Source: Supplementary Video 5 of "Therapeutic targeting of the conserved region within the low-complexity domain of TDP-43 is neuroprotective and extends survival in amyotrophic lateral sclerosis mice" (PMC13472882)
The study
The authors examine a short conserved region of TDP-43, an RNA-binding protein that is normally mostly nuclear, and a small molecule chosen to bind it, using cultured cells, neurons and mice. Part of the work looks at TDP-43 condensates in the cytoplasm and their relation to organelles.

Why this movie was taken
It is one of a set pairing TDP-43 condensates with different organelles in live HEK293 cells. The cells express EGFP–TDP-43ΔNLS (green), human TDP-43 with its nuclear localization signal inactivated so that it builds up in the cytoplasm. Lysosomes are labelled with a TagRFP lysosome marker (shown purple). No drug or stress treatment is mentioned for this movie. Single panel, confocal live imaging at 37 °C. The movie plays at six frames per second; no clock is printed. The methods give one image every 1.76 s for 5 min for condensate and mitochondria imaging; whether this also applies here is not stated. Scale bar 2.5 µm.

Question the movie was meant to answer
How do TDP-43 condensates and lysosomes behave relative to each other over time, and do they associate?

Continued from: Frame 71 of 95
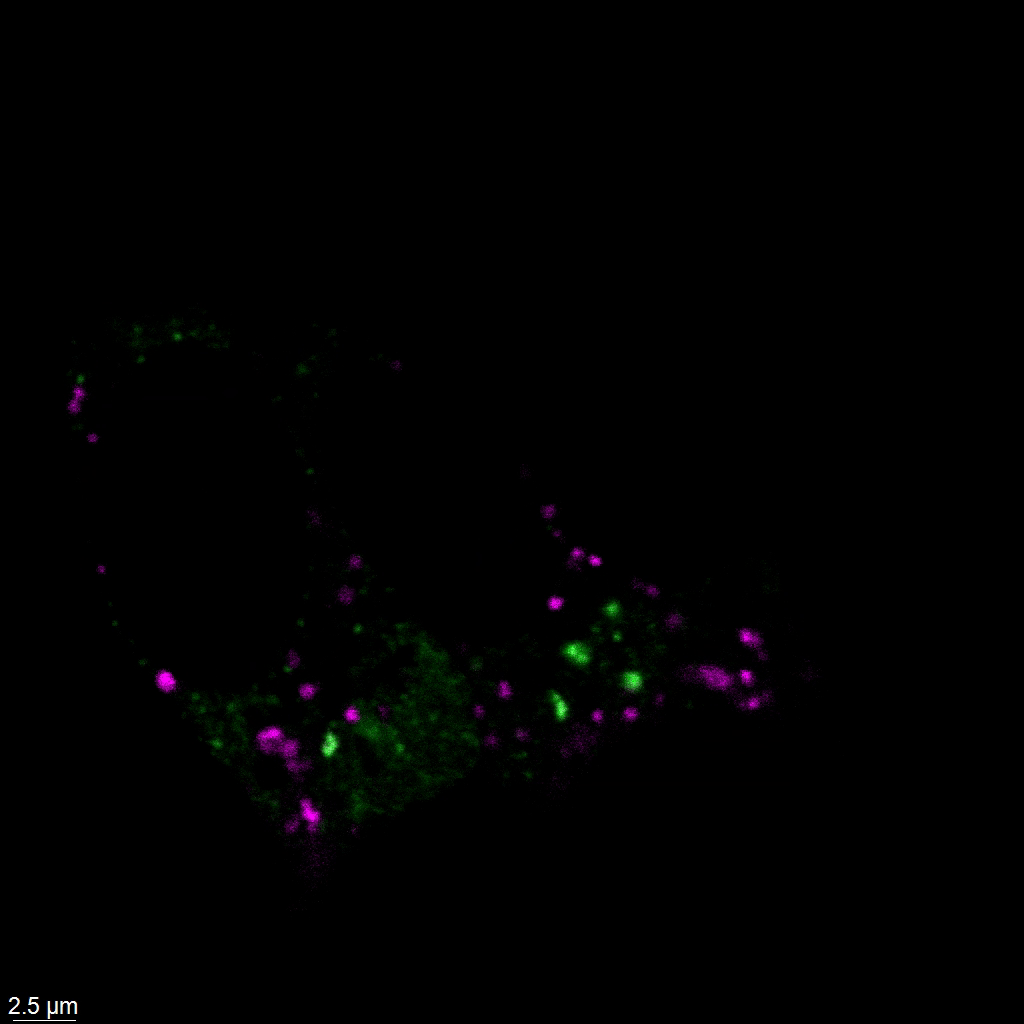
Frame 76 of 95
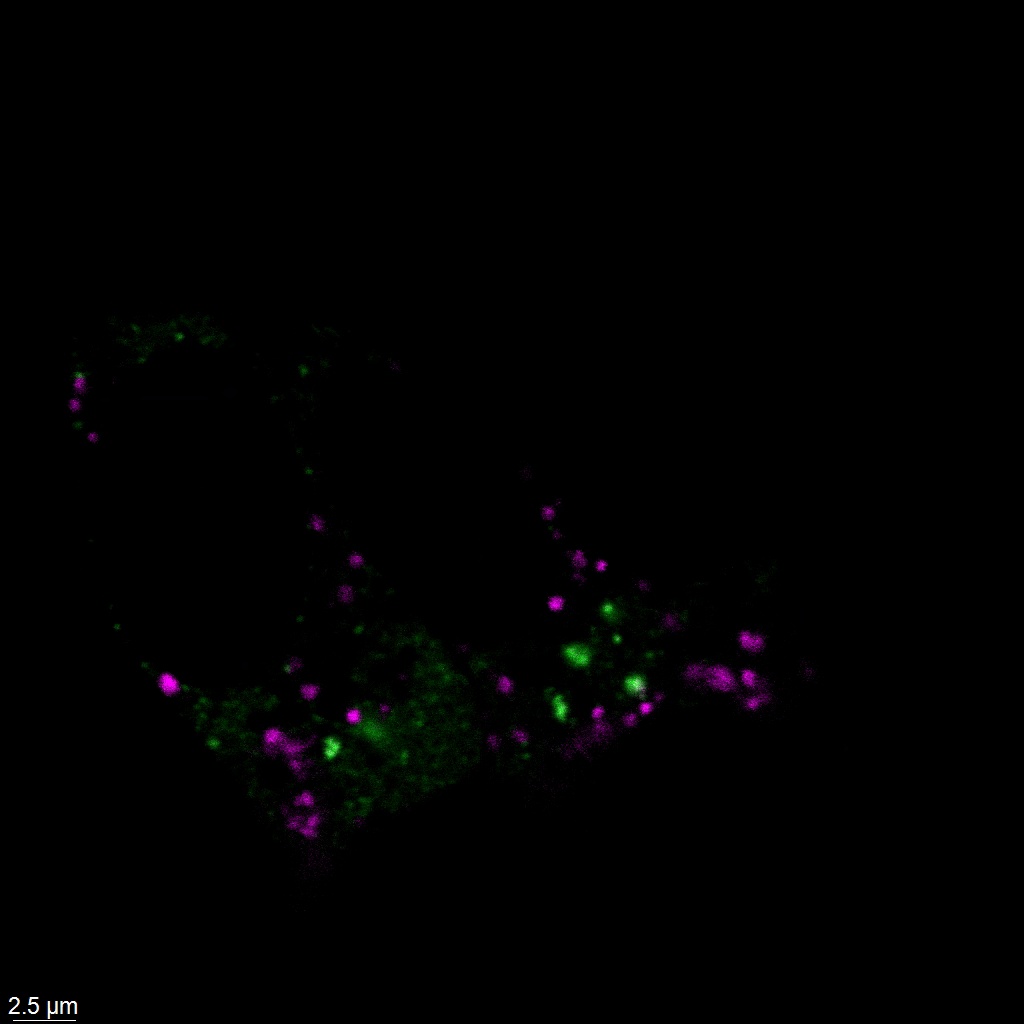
The far-side TDP-43 condensate regains lysosome contact after their apparent parting. It moves only about 0.2 µm, yet lysosome signal now clearly overlaps its lower rim, and a bright lysosome appears about 1 µm below as the earlier one dims. A partner has probably arrived or risen into focus, so the condensate seems to be visited repeatedly rather than permanently docked; the overlap could also be stacking in depth, so it does not show uptake.

Beside the large dark area, a lysosome shifts about 0.4 µm to touch a nearly stationary TDP-43 punctum as it separates from another lysosome, again suggesting that lysosomes make the approach. The faint punctum above the left cluster keeps its partner, with closer overlap.

The far-right body resolves into at least two lysosomes, favouring crowding over the merger I allowed. The pool-edge pair stays about 1 µm apart, and the largest and curved condensates remain irregular without clear lysosome contact.

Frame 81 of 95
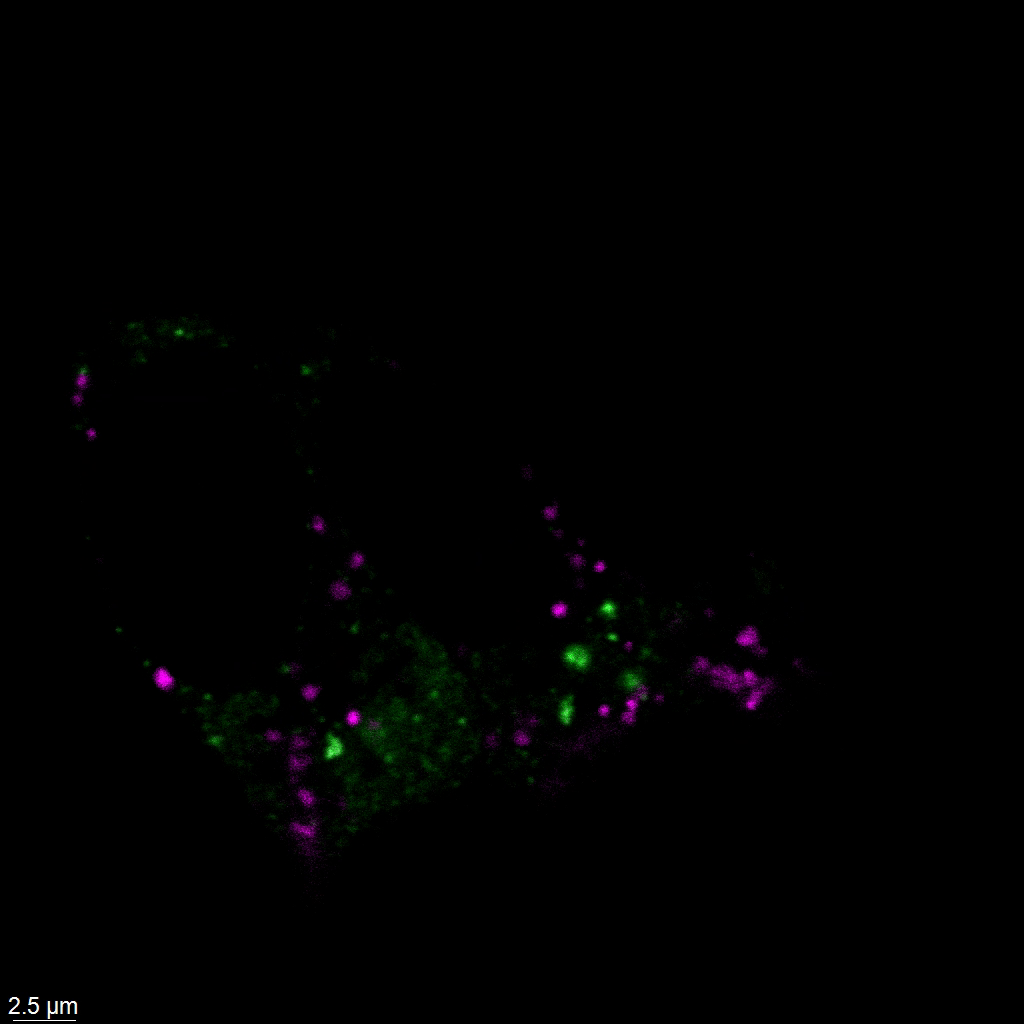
Lysosomes keep rearranging around TDP-43 while the clearest contacts persist only loosely. The far-side condensate dims in place, probably by shifting in depth, yet lysosome signal still touches its lower rim and others now line up just beneath it. This supports repeated visiting, although crowding would look similar.

The large lysosomal body that anchored the left cluster loses about three-quarters of its signal in this step, leaving a small spot and a vertical chain of dimmer lysosomes. The chain does not gain the lost signal, so the body probably left the optical plane or dispersed, and did not simply feed the chain. The adjacent condensate is not carried with it; it becomes wedge-shaped with no clear lysosome overlap.

At the pool edge, the hazy condensate nearly merges into the surrounding granular pool while its bright lysosome stays put. Faint lysosome signal now lies where the condensate was. Unlike its brief early dip, this loss has lasted several images, so dispersal is as open as movement in depth, and nothing here demonstrates degradation.

The small pair beside the large dark area stays in contact and shifts slightly, but nearby lysosomes shift similarly, so this need not mean tethering. The faint punctum above the left cluster also keeps its partner, now more side by side.

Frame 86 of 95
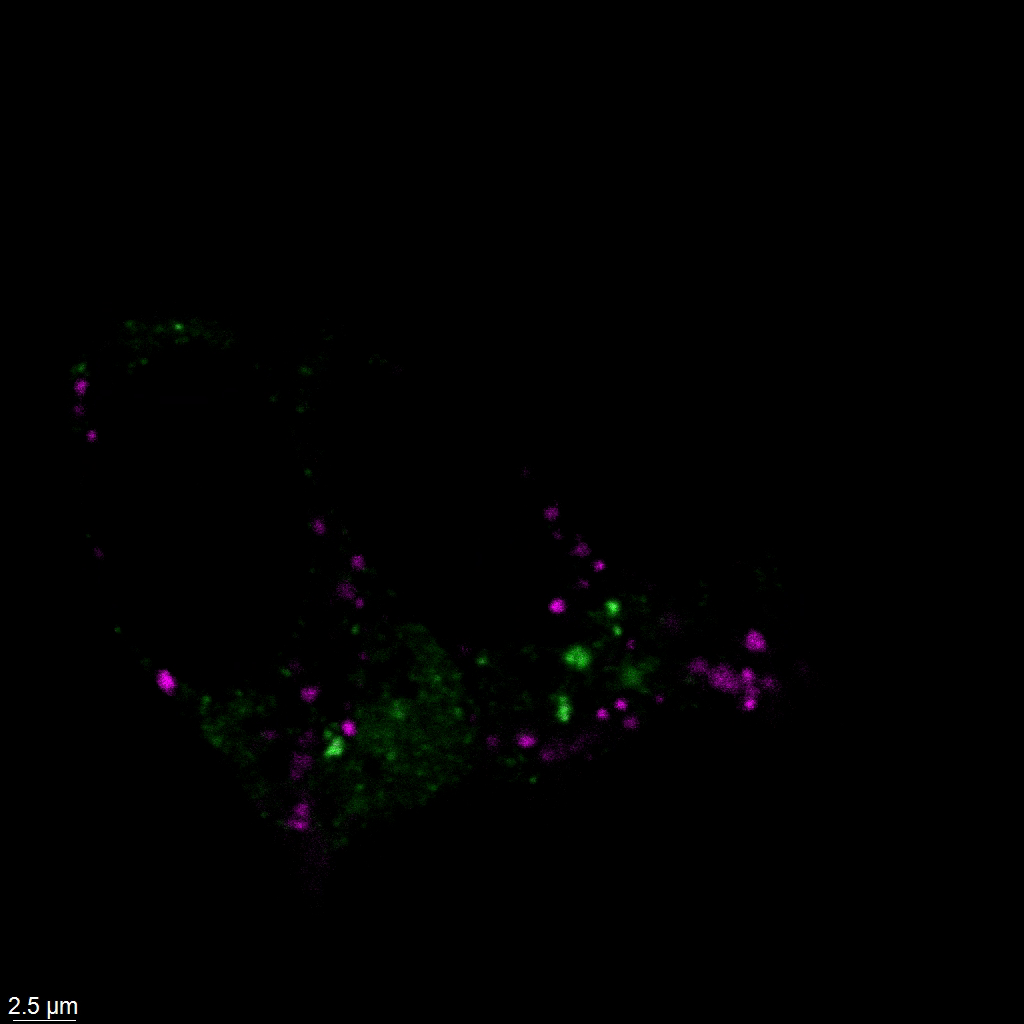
The far-side TDP-43 condensate loses its visible lysosome contact again. It stays in place and dims further, while the lysosomes lined up beneath it spread apart, leaving the nearest about 1.2 µm away centre to centre. This supports visiting over docking, though the condensate has probably shifted in depth, which could hide a remaining contact.

The pair beside the large dark area also loosens, from about 0.35 to 0.7 µm between centres, so that contact was brief. The faint punctum above the left cluster still has a dim lysosome close by, about 0.4 µm away and now only side by side.

At the pool edge, the bright lysosome moves about 0.5 µm toward the neighbouring wedge-shaped condensate and now nearly touches it. That condensate stays put and gains small TDP-43 lobes on its near side, by budding, fusion or refocusing. Lysosomes again seem to make the approach. The pool-edge condensate can hardly be told from the granular pool any longer. The faint lysosome signal that lay over it is also gone, so it gives no support for uptake.

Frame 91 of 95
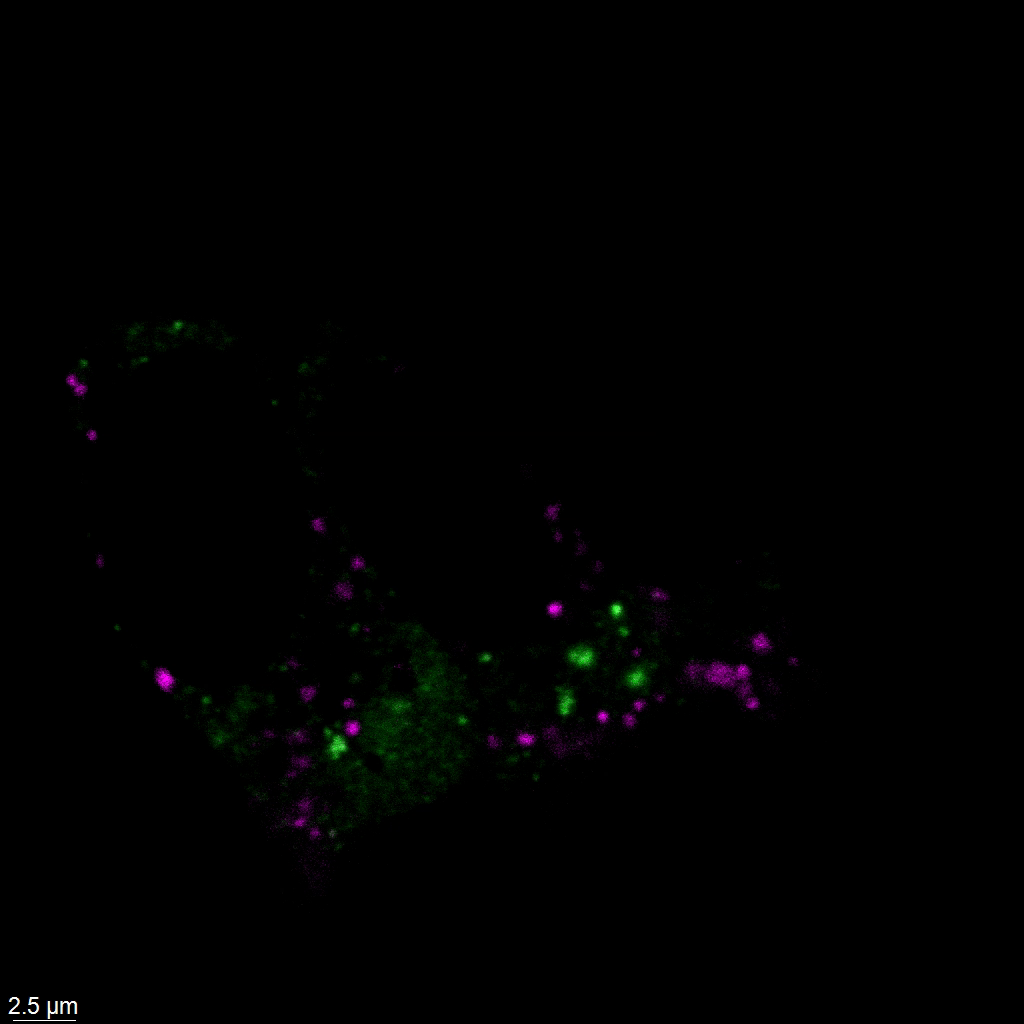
The far-side TDP-43 condensate is free of visible lysosome contact even now that it is sharp again. It brightens into a compact body almost in place, so its earlier dimming was more likely movement in depth than dissolution. Its nearest visible lysosome sits about 1 µm away without overlap. My caution that poor focus might hide a remaining contact now carries less weight, and this condensate looks visited rather than docked. The pool-edge condensate, by contrast, has not come back.

At the pool edge, the bright lysosome and the irregular condensate beside it shift together by about 0.15 µm and keep their roughly 0.9 µm spacing. The largest, upper and curved condensates, which lack lysosome contact, shift similarly, so local cytoplasmic movement explains this as well as tethering does. The faint punctum above the left cluster still sits about 0.4 µm from its dim lysosome, the one association that has outlasted the others.

Two lysosomes now crowd together beside the large dark area, probably after transport, but their neighbouring TDP-43 punctum remains separate. The largest condensate stays lobed and the curved one elongated, consistent with slow relaxation. No uptake is visible.

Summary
With its nuclear localization signal inactivated, TDP-43 collects in the cytoplasm as a granular pool and membraneless condensates, among lysosomes that probably travel on microtubules. The file holds only 19 different images, each shown for five frames, so frames 1 to 91 cover every image; if the 1.76 s interval applies, they span about 32 s. Most bright condensates persist within about 1.5 µm of their starting positions while many lysosomes cluster, separate and relocate. The wedge-shaped condensate in the left-hand group lies against lysosome signal at frames 26–36, loses most of it by frame 41 and nearly meets another lysosome at frame 86. The far-side condensate contacts lysosomes at frames 36–61, parts from the visible one by frame 71, regains contact at frames 76–81 and is clear at frame 91. A faint punctum above the left cluster stays 0.3–0.6 µm from one small lysosome, centre to centre, throughout, though it swings around it. Several condensates fade and brighten in place at different times, probably by moving in depth. The pool-edge condensate is the exception: it fades from frame 56, does not recover and ends indistinguishable from the pool, by leaving the plane or dispersing. A large lysosomal body in the left cluster also fades away between frames 71 and 86. I saw no clear uptake.

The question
The movie answers this partly. TDP-43 condensates and lysosomes come into close, repeated and reversible apposition, but most bright condensates lack a stable partner, and the largest has no clear contact in any image. Bright condensates lie within 0.3 µm of lysosome signal in about 21% of observations. Displacing the lysosome image by 1–2.4 µm gives about 29% on average (range 15–44%), so their proximity is no greater than crowding would produce. With only about six condensates, a weak attraction could be missed. Lysosomes usually shift without carrying condensates, and shared movements often extend to unattached neighbours. In neurons, annexin A11 can tether RNA granules to moving lysosomes (PMC6890474); no such joint transport is seen here. The faint punctum is the one lasting pair, but both members barely travel and their steps are only weakly related, so tethering is possible, not shown. A single optical plane cannot distinguish contact from overlap in depth, and slower degradation is untested.

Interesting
First, the largest condensate remains uneven or lobed, and the curved one lengthens from about 0.5 to 1 µm with no lysosome attached. A viscous or gel-like interior, or unfused clusters, could explain this. Confidence is low to moderate because half a minute may be too short for joined bodies to round up; photobleaching recovery and fast super-resolution volumes would test it.

Second, condensates and lysosomes take similar typical steps, about 0.14 µm per image, but lysosomes make far more long ones: about 12% of linked lysosome steps exceed 0.4 µm, against 1% for bright condensates. Condensates may simply lack motor coupling, or be held by cytoskeleton, endoplasmic reticulum or a dense cytoplasmic mesh. Confidence is moderate for the difference and low for its cause. Tracking both in three dimensions, with inert particles of similar size and with microtubules or actin disrupted, would help.

Third, the granular TDP-43 pool contains almost no bright lysosomes, which stay mainly around its border, and it has small dark gaps from the first image on. It could be organelle-rich cytoplasm that excludes lysosomes, with vacuoles or other organelles filling the gaps, or a section through a nucleus retaining some mutant protein. Confidence is moderate for the exclusion and low for its identity; nuclear, endoplasmic reticulum and membrane markers in volumes would decide.

